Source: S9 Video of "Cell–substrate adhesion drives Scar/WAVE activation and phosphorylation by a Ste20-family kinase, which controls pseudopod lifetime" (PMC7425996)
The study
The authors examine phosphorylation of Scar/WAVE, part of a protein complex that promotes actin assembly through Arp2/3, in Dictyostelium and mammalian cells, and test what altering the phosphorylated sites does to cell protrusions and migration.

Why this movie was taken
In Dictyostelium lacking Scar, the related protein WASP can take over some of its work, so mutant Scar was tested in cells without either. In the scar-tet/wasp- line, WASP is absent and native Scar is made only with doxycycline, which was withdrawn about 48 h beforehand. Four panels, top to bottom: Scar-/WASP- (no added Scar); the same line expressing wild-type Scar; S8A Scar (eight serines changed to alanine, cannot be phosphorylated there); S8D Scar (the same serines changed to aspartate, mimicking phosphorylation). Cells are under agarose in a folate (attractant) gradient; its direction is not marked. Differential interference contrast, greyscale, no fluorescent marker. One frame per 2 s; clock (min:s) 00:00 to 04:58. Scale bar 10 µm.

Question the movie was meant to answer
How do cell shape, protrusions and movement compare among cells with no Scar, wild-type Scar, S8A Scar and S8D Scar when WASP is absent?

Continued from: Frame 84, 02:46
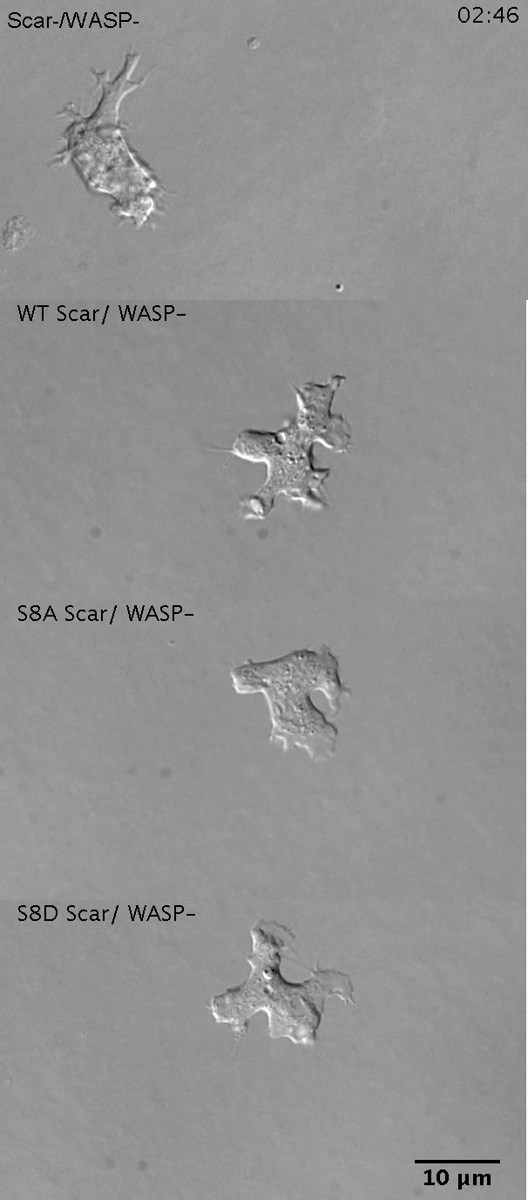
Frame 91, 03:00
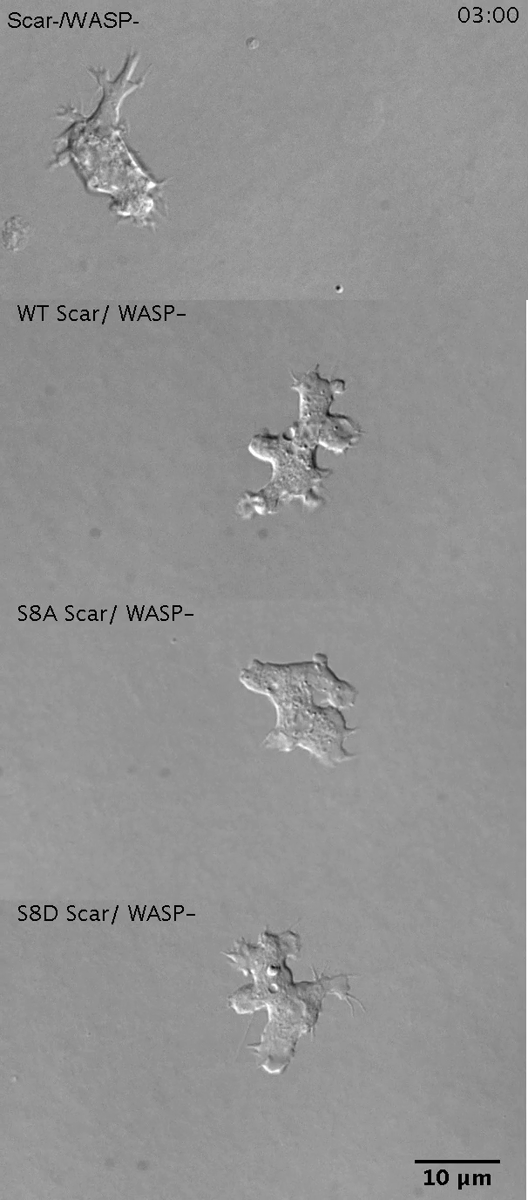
The Scar-expressing cells keep redirecting growth while their rears follow. The S8D cell shifts most: its lower lobe pushes out almost 4 µm into a granule-containing arm, mostly by 02:56, and its upper lobe broadens into a spiked, divided margin. Its side flap shrinks back among its threads, so that refilling was brief, and its blunt rear draws in about 2 µm. Phosphomimetic Scar still supports strong but shifting protrusion, probably through Arp2/3.

The S8A cell raises a small lobe at its upper corner by about 02:50, which then shrinks to a knob on a narrow neck. It could be a bleb or a failed pseudopod. Its upper front widens and fills with granules, and the cleft below, deepening earlier, nearly closes as the two fronts meet.

The wild-type cell broadens its narrow upper tip, gaining 1–2 µm, as its rear advances nearly 2 µm. The tip of its short rear fibre now moves in with the cell and the fibre is gone by 02:58, so its attachment probably let go and the fibre was reabsorbed.

The Scar-/WASP- cell remains stationary, with only its spikes.

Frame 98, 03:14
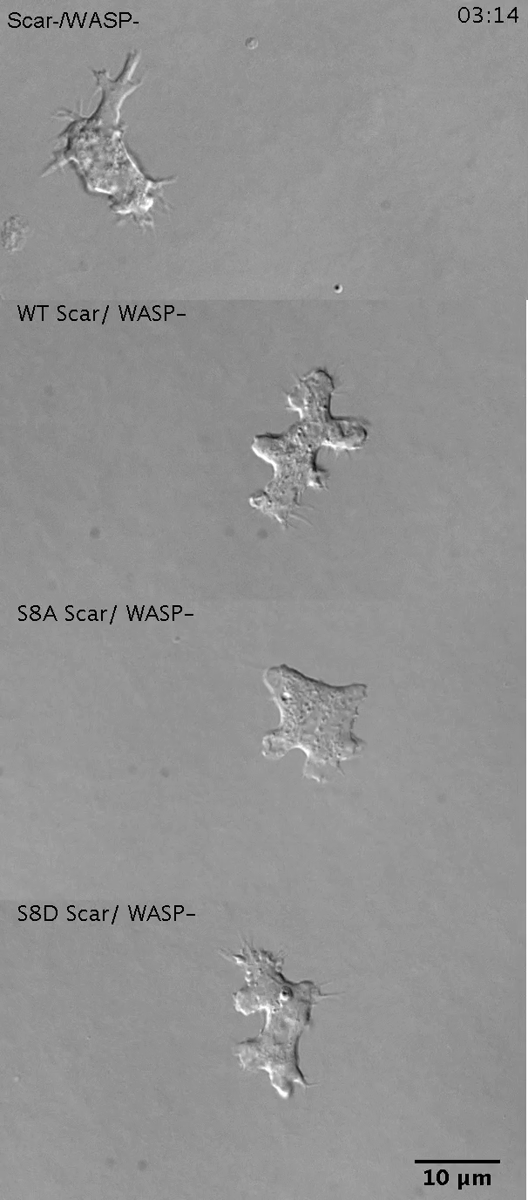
The Scar-expressing cells are consolidating their bodies while placing new protrusions elsewhere along the margin. In the S8A cell, the cleft closes by about 03:08 as granules fill the joined fronts, making the body nearly square. The rear knob merges into a corner that advances about 3 µm, leaving a faint thread behind. The small upper knob shrinks to a thin spike that then fades, fitting a failed protrusion. Two smooth, granule-poor lobes bulge from the lower margin, probably Arp2/3-driven, although blebs are possible.

The S8D cell extends its lower arm about 3 µm and adds a broad side lobe from about 03:08. Its upper margin collapses to spikes and its side arm shortens by 2–3 µm; with the vesicle following, the lower arm now appears to be leading.

The wild-type cell's front stalls, while its side lobe gains about 1 µm. Its rear draws in by 1–2 µm, with spiky fibres replacing a rear lobe.

The Scar-/WASP- cell lengthens a few spikes, probably filopodia, without translocating.

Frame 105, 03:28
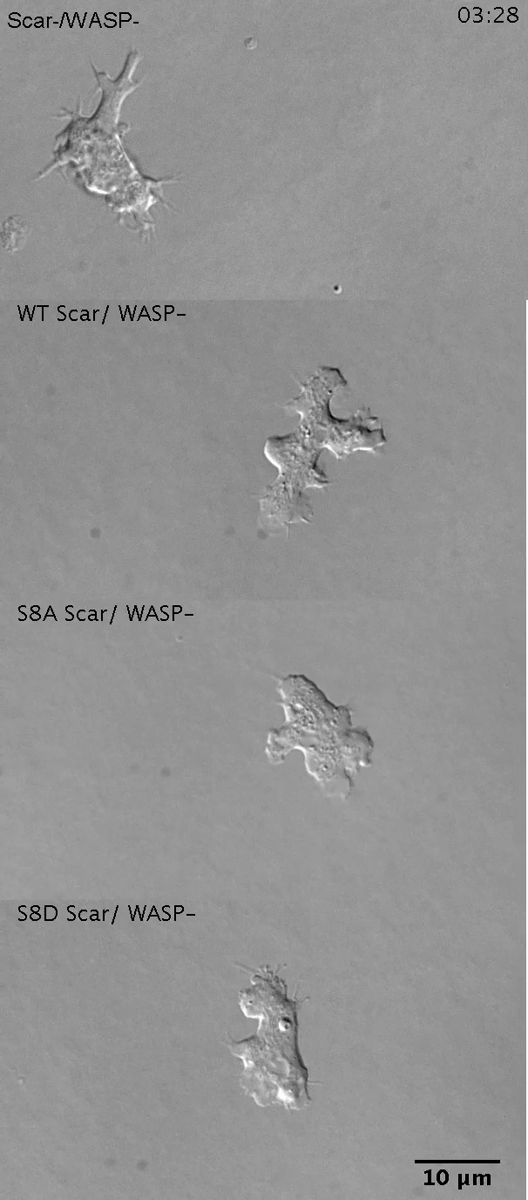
The Scar-expressing cells are building new fronts while old ones fail, even at a withdrawing rear. The wild-type cell spreads a thin, granule-poor sheet from its rear, mainly after 03:20, where the lobe had been giving way to spiky fibres, so that retreat was not final. Its side lobe also gains about 2 µm, while its upper lobe hardly advances. The rear sheet probably reflects renewed Arp2/3-driven actin assembly.

The S8D cell fills the gap between its side lobe and lower arm by about 03:24, making one broad, ruffled front. The spiked upper margin draws in about 2 µm and the large vesicle moves forward about 3 µm, supporting the lower arm as leading, with myosin II probably contracting the rear.

The S8A cell loses its upper front corner as the lobes on its lower margin enlarge and advance 1–3 µm. Their persistence favours Arp2/3-driven pseudopods over brief blebs, and the front has turned sideways.

The Scar-/WASP- cell stays in place but pushes a cluster of spikes about 1 µm beyond its lower end, joined by a thin web, so slow protrusion continues without a broad pseudopod.

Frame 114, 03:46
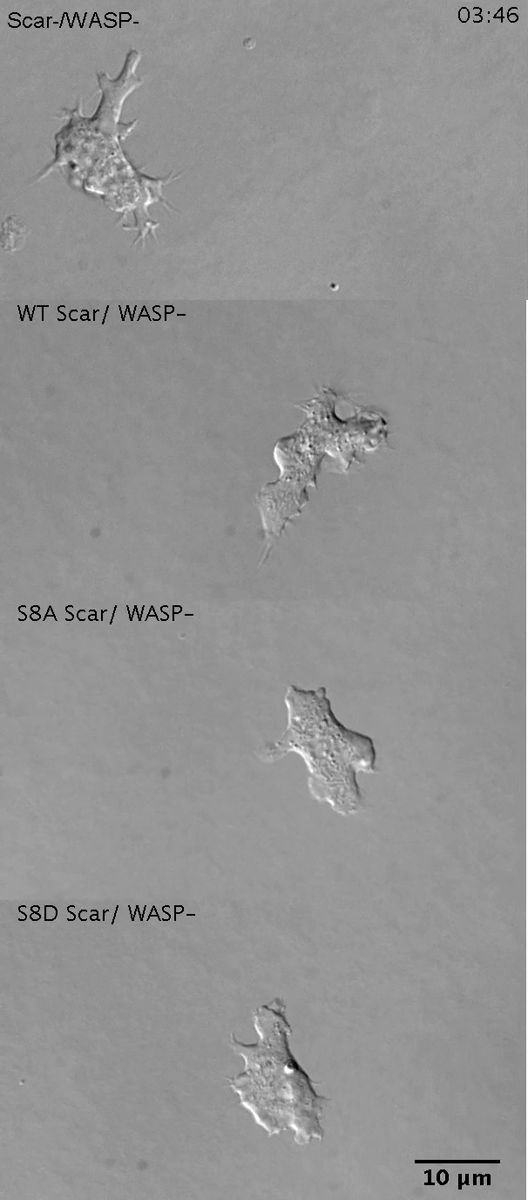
The S8D cell is now translocating as a coordinated unit. Its broad, ruffled lower front advances about 4 µm while its upper end withdraws similarly, the spikes there shortening into a crumpled cap. The large vesicle moves forward about 5 µm and the rear narrows to a neck, so cytoplasm is probably being squeezed forward by myosin II as Arp2/3 builds the front. Phosphomimetic Scar can therefore support sustained directional movement, despite the earlier divided pushing.

The S8A cell advances its lower lobe about 2 µm and keeps a smooth, rounded side lobe, while its upper end draws in by 1–2 µm. Its opposite side arm collapses to a thin, knobbed process, probably still adherent.

The wild-type cell's upper lobe crumples to spikes after about 03:36, nearly enclosing the gap beside its side lobe. Its rear sheet extends about 3 µm but tapers to a thin point, so it has not become a broad new front.

The Scar-/WASP- cell rearranges the spikes at its lower end without translocating.

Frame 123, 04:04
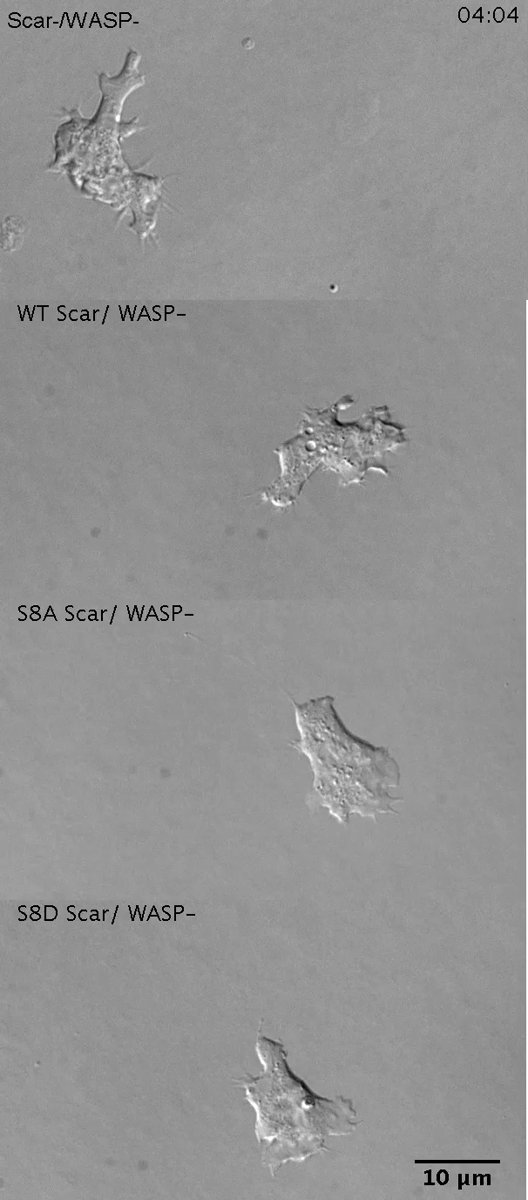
The Scar-expressing cells are pulling their rears in rapidly behind broad fronts. The S8A cell fills the notch between its two lobes by about 03:56 and becomes fan-shaped, with a thin, granule-poor sheet gaining nearly 3 µm on its outer side. This joining again favours Arp2/3-driven spreading over separate blebs. Its knobbed side arm is reabsorbed, and a faint thread trails from its rear corner, probably a retraction fibre.

The S8D cell's narrow rear withdraws about 4–5 µm, leaving a short fibre, and its vesicle follows. Its lower front gains almost 3 µm while a corner extends into a ruffled arm, so travel continues as the front begins to divide.

The wild-type cell's pointed rear sheet collapses, mostly between 03:48 and 03:56, to a knobbed stub, probably as adhesion yields to myosin II. Its opposite front gains about 2 µm, confirming that the rear sheet failed as a competing front. The gap beside its upper lobe reopens.

The Scar-/WASP- cell does not travel, but granular cytoplasm moves into the spiked process at its lower end and a concave flank begins to set this end off as a separate lobe.

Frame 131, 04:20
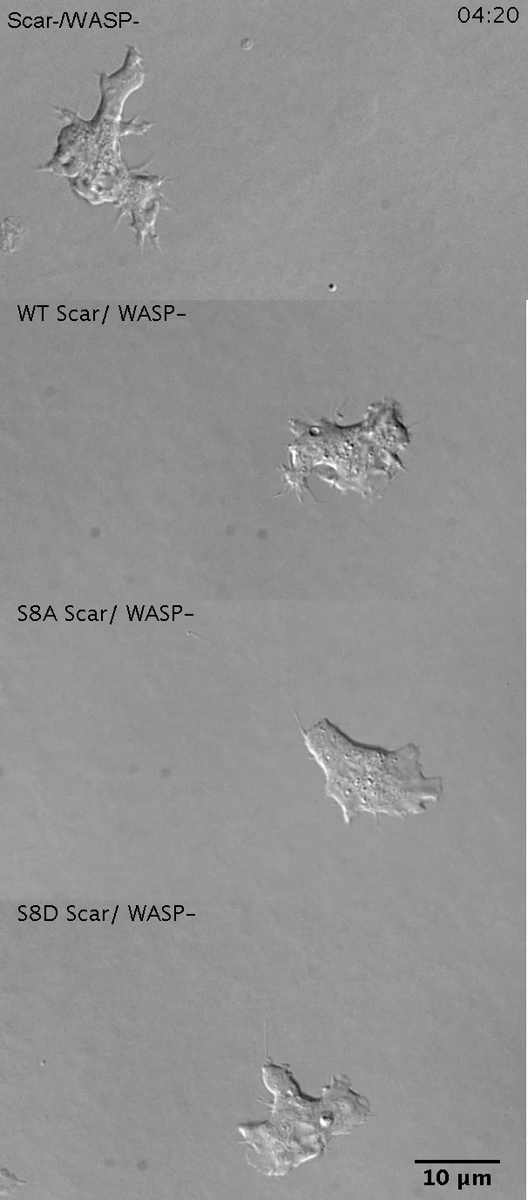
The Scar-expressing cells keep withdrawing their rears while sending new growth sideways. The S8A cell turns its fan: one side spreads about 5 µm into a thin, two-cornered front, and the rear follows by about 3 µm onto a retraction fibre. The lower margin stops advancing and keeps a spike nearly in place, so broad protrusion, probably Arp2/3-driven, has shifted direction without losing vigour.

The wild-type cell collapses its rear stub to a star of fine fibres, most clearly after 04:10, as expected when a contracting rear leaves adherent threads. Its thin flank sheet gains 1–2 µm and its far front grows little, while the small upper lobe shrinks to a thread.

The S8D cell rounds its rear into a knob, withdrawing about 3 µm along a fibre whose tip stays fixed. Its ruffled arm broadens and a lower corner spreads sideways, mainly after 04:12, completing the front division begun earlier.

The Scar-/WASP- cell forms smooth, rounded bulges along its lower flank but does not travel. They resemble blebs, yet such cells rarely bleb [PMC5800805], so slow pressure-driven bulging or membrane folding is also possible.

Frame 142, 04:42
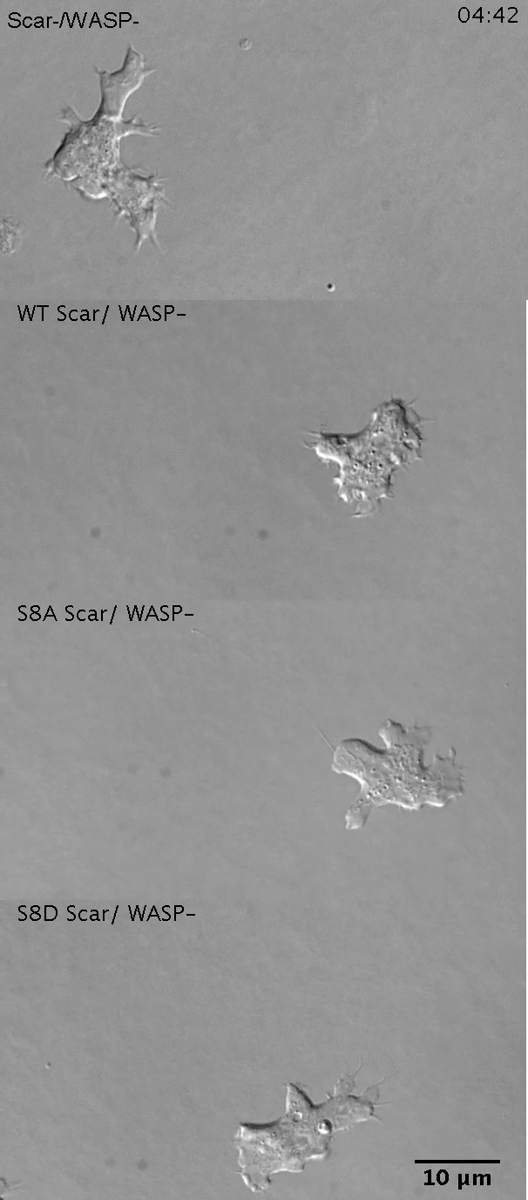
The Scar-expressing cells keep pulling up their rears while starting protrusions at several sites. The wild-type cell reabsorbs its star of rear fibres by about 04:28, opening the gap beside it, and draws that side in about 3 µm, probably by myosin II. Growth turns sideways: its lower flank extends 2–3 µm as a ruffled lobe, while the front gains only 1–2 µm.

The S8A cell breaks up its fan. From about 04:26 a flap swells where the lower spike had held in place; the body then moves on, leaving it on a narrow neck, so adhesion probably pins it. A second lobe grows from the upper margin as front and rear each advance 2–3 µm, so splitting does not halt travel.

The S8D cell shrinks its rear knob to a point and lengthens its lower corner about 2 µm, while its opposite arm extends, then thins into spikes.

The Scar-/WASP- cell flattens its lower bulge only gradually and keeps the rounded one beside its flank spikes for more than 20 s, while its body narrows above the lower lobe. Slow reshaping therefore fits better than repeated blebbing, and it does not travel.

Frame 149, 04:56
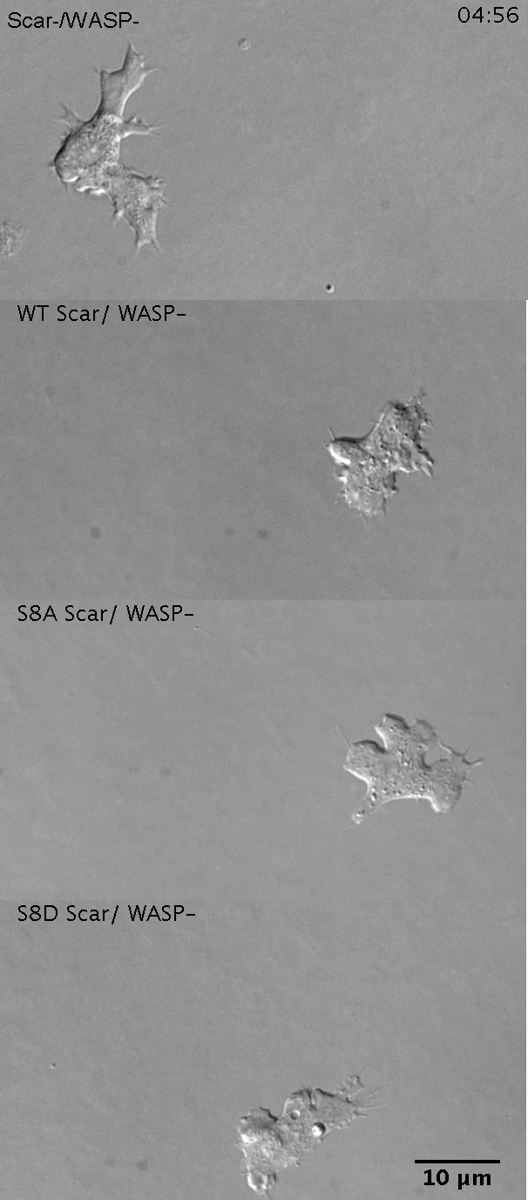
The Scar-expressing cells are still withdrawing their rears and redistributing protrusions as the recording nears its end. The S8A cell draws its rear corner in about 1.5 µm and drains the pinned flap to a thin, knobbed thread whose tip barely moves, supporting adhesion there. Its upper lobes broaden and its lower front corner rounds out, while a spiked process reaches about 2 µm beyond the margin between them.

The wild-type cell pulls its rear corner in about 2 µm, probably through myosin II. A front corner extends into a ruffled point as the flank lobe stalls and becomes fringed with spikes.

The S8D cell absorbs its pointed rear by about 04:52, but keeps protrusions at both ends, leaving a narrower body.

The Scar-/WASP- cell smooths and slightly rounds one flank without travelling. Across nearly five minutes, all three Scar forms support broad protrusion and movement absent from this cell. One cell per condition cannot establish whether S8A and S8D differ quantitatively from wild type.

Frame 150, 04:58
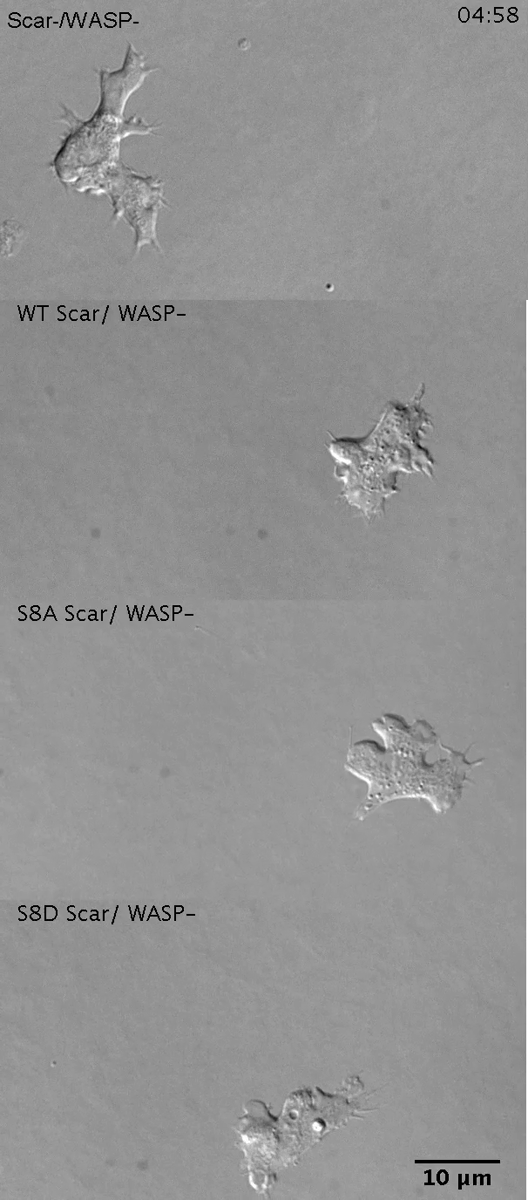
The cells change little in these last 2 s, and the contrast between them holds. The wild-type Scar cell straightens the crumpled point at its front corner into a distinct, finger-like process, whose tip gains less than 1 µm while the body behind it barely moves. The earlier "ruffled point" therefore now looks more like a filopodium or narrow spike, probably stiffened by bundled actin, though part of it may simply have come into focus.

The S8D cell rounds out a small, smooth lobe on its upper flank, which could be a bleb or a starting pseudopod; the recording ends before its persistence can tell. The S8A cell thins its pinned thread slightly further and keeps its lobed front. The Scar-/WASP- cell is unchanged.

Thus, without WASP, both S8A and S8D Scar, like wild-type Scar, restore broad protrusion and travel in these examples. Phosphorylation at these sites is therefore probably not needed to activate Scar, but it may tune how long or how widely protrusions grow, which needs measurement across many cells.

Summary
Dictyostelium amoebae crawl by pushing out branched-actin pseudopods and withdrawing the rear. Active Rac normally switches on Scar, which activates Arp2/3; myosin II probably drives the rear contraction seen here. The Scar-/WASP- cell keeps spikes, probably filopodia, and makes no broad pseudopod. It is not inert: its upper process lengthens, mostly by 00:26, its lower end becomes a separate spiked lobe (03:28–04:58), and it creeps about 2.4 µm over the substrate, 0.5 µm/min.

Each Scar-expressing cell instead travels about 22 µm, measured against the slowly drifting background. The S8A cell reverses its axis (00:26–00:46), forks (01:20), divides its front again (02:18–02:36), then forms a fan (04:04) that turns and breaks up. The wild-type cell elongates (01:00–01:20), splits into lobes (02:18–02:36) and starts, then loses, a competing rear sheet (03:28–04:04). The S8D cell pushes in opposing directions (01:20) before moving as a unit behind one front (03:46), which then divides.

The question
The movie answers partly. Without Scar or WASP, the cell stays spiky and nearly stationary (00:00, 02:36, 04:58), covering about 6 µm² of new ground per 10 s. Wild-type, S8A and S8D Scar all restore broad, changing protrusions, covering about 15, 17 and 20 µm² per 10 s, and net travel at 4.3–4.6 µm/min (compare 00:00 with 04:58). Phosphorylation at these serines is therefore probably not required for Scar activity, as concluded elsewhere [PMC7781634], and mimicking it does not abolish activity. S8A shows broad joined fronts (04:04) and S8D opposing arms (01:20), but each cell takes several shapes. The wild-type path is straighter here (about 24 µm against 37 µm for each mutant). One cell per condition cannot show differences in speed, pseudopod size or lifetime, and the unmarked gradient direction prevents judging chemotaxis. In related cells with both Scar and Abi mutated, the unphosphorylatable pair made fewer, longer-lived pseudopods [PMC8700165].

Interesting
1. Failed protrusion sites can restart. The S8D side sheet collapses to threads (02:36), refills (02:46), then shrinks again (03:00–03:06). Scar or adhesions left there might favour regrowth. Regrowth is clear; its cause is a guess. Fluorescent Scar complex and an adhesion marker, imaged together, could test whether either persists.

2. The Scar-/WASP- cell remodels slowly, lengthening at both ends and bulging along its flank (04:20–04:42). Cells lacking both proteins rarely bleb and form spikes through the formin dDia2 [PMC5800805], so formins and cortical contraction might reshape it without pseudopods. The net change is clear, the mechanism uncertain. dDia2 loss, blebbistatin and an F-actin reporter could separate these.

3. Adhesion may limit how quickly losing protrusions clear. The S8A tether spot of 00:00 anchors a thread again at 02:02; the long wild-type fibre holds from 01:20 and lets go at about 02:28; the S8D backward arm holds, then shortens within about 4 s (01:34). I am fairly confident about adhesion and less so about myosin II tension. Interference reflection imaging, substrates of different adhesiveness and myosin II-null cells could test this.

